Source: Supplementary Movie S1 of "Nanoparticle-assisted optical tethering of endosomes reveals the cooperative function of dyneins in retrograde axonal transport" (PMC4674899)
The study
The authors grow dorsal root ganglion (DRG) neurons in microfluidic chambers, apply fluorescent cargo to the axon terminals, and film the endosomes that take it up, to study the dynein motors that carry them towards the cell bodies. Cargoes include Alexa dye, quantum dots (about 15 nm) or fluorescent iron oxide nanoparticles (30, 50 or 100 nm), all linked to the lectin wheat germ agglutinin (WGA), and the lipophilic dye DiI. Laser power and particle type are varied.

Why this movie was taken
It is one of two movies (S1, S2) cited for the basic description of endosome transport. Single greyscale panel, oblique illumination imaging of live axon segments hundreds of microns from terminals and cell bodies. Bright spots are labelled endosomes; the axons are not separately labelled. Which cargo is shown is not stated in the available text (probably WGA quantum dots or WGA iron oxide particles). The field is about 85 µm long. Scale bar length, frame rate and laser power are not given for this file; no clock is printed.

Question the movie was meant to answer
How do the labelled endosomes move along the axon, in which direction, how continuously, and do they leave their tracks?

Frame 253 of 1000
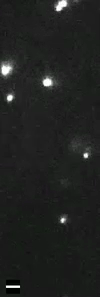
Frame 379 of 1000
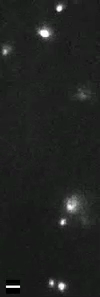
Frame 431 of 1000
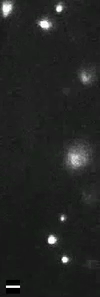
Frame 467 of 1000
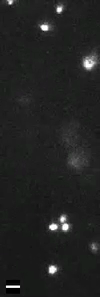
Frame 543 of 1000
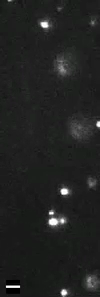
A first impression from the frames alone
A tethered endosome shows two creep-and-snap-back cycles, then breaks free. Seen: this endosome arrives by about frame 200 and stays within a range of about 2.5 µm. Its movement looks like a sawtooth. It creeps about 1.2 µm forward (about frames 200-286) and is back about 2 µm by 314-343. It creeps forward again over roughly 85 frames, holds until 467, and is back by about 1.9 µm at 485. Both returns end at nearly the same place, and by 571 it has run off. The first return happens with no resolved endosome passing. The notes recorded the slips separately, not as a repeating cycle. Inference: a few dyneins load an elastic tether until they detach, and the endosome recoils to the anchor until the tether finally gives way. If so, the return point marks an anchor. Caveats: sampling is sparse, the spot is very faint at 286, and at 485 a passing neighbour lies less than 1 µm to the side, so a swap of identities is possible.

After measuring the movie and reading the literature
Parked endosome hops both ways, no clear snap-back
One labelled package that stalled in a nerve fibre shuttled back and forth over about 2-3 micrometres before moving on, but its backward moves were not measurably more abrupt than its forward ones, so it does not clearly show the stretch-and-recoil cycle that the same paper already reports elsewhere.

Needed but impossible here: timing of single recoils, their exponential or constant-speed shape, and motor or actin perturbation. The one decisive test that could be run, time asymmetry, came out null. All claims concern one endosome.

It parks from about frame 167 to 535, moves back and forth over 2.5-3 µm, then leaves. The first slow advance, about 2.4 µm, and a return of about 2.3 µm near frames 289-299 are real, although the spot is then close to background. At 467-485 an exchange with the passing endosome is unlikely, since the two differ in x before and after, but their images overlap and that return is poorly timed.

The stills missed moves. Tracking gives four backward and four forward legs, turning back at -0.07, 0.18, 0.80 and -0.68 µm rather than at one anchor. Clean four-frame steps above 0.6 µm number 14 forward and 13 backward. The skew is not significant, and backward legs are not reliably faster (p=0.44, only four against four). It then slides behind the supposed anchor and jumps forward at 535-537.

The same test recognises true tethering: three of three known-tether movies show strong asymmetry. Cut down to as few cycles and as many gaps as here, detection is 56-100%. So the null counts against a tether without excluding one. The skew has the sign a tether predicts, and a few steps exceed runner speed. I had used other parked endosomes in S1 and S2 as support; their stretches are too short for that, and I withdraw it.

The likeliest reading is a pause with short reversals. The first return runs at free-runner speed, and one hold lasts 32 frames, roughly 3-5 s at an inferred 6-10 fps, longer than published stalls of 0.8 ± 0.45 s. That kinesin drives the returns is inference; no motor was imaged.

A tether would not be new. The source paper's main result is stall, recoil and occasional escape (Figs 1-3, 6), shown for a quantum-dot endosome in Fig. S5, with forward snaps in Fig. 2e. Reversals around pauses are also known (PMC10662051). What remains is one endosome wandering both ways in a movie cited for almost unidirectional transport, which that word 'almost' covers.

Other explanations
1. Weak or intermittent elastic tether (the first reader's reading; the paper's NOTE): about 30%. For: excursion size and constant x match quantum-dot jumps in Fig. S5a; the backward slide then forward snap at 535-537 resembles the opposite jumps of Fig. 2e; the first advance is slow; skew is negative. Against: asymmetry not significant. Power for this test, using known-tether movies scaled to this amplitude with noise: 75-100% with their own jump rate; when cut to about 8 legs with this track's missing frames, 56-100%, and skew below -0.4 in 98-100%. Our -0.39 lies just outside that range; the -0.70 for frames <355 lies within. So a weak tether is disfavoured, not excluded.
2. Identity swap or merged images making the returns: about 5%. Seen against: x separates the spots at 467-485, and no resolved neighbour at 287-317; frames 355-379 were dropped.
3. Two nearby blinking cargoes: about 5%. Blinking is strong and positions cluster near y=225, 222, 218.5, but moves also occur at constant brightness (439-441).
4. Drift or codec freezing: rejected.

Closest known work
PMC4674899 (source, opened): same cell type, excursion size, proposed mechanism and escape; differs in that its tethered examples have a clear slow-rise, fast-fall sawtooth. It says QD jumps are rare (<6% at 45 W/cm2) and that rare jumps were reported earlier for melanosomes, QD-EGF and QD-NGF endosomes (its refs 59, 60, 27; not opened). PMC10662051 (passages opened): vesicles carrying dynein and kinesin-3 in vitro show pauses, tug-of-war and reversals; same back-and-forth around pauses, but reconstituted. Left as new: only that one endosome in S1 wanders 2-3 µm both ways.

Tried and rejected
Identity swap; drift; codec freezing. Asymmetry test null on the spot with two power checks. The neighbour comparison in my first draft was withdrawn as evidence after the short-window power proved to be 0-60%. First automatic tracker followed the passer after frame 471 and was discarded. Searches found no direct match besides the source.

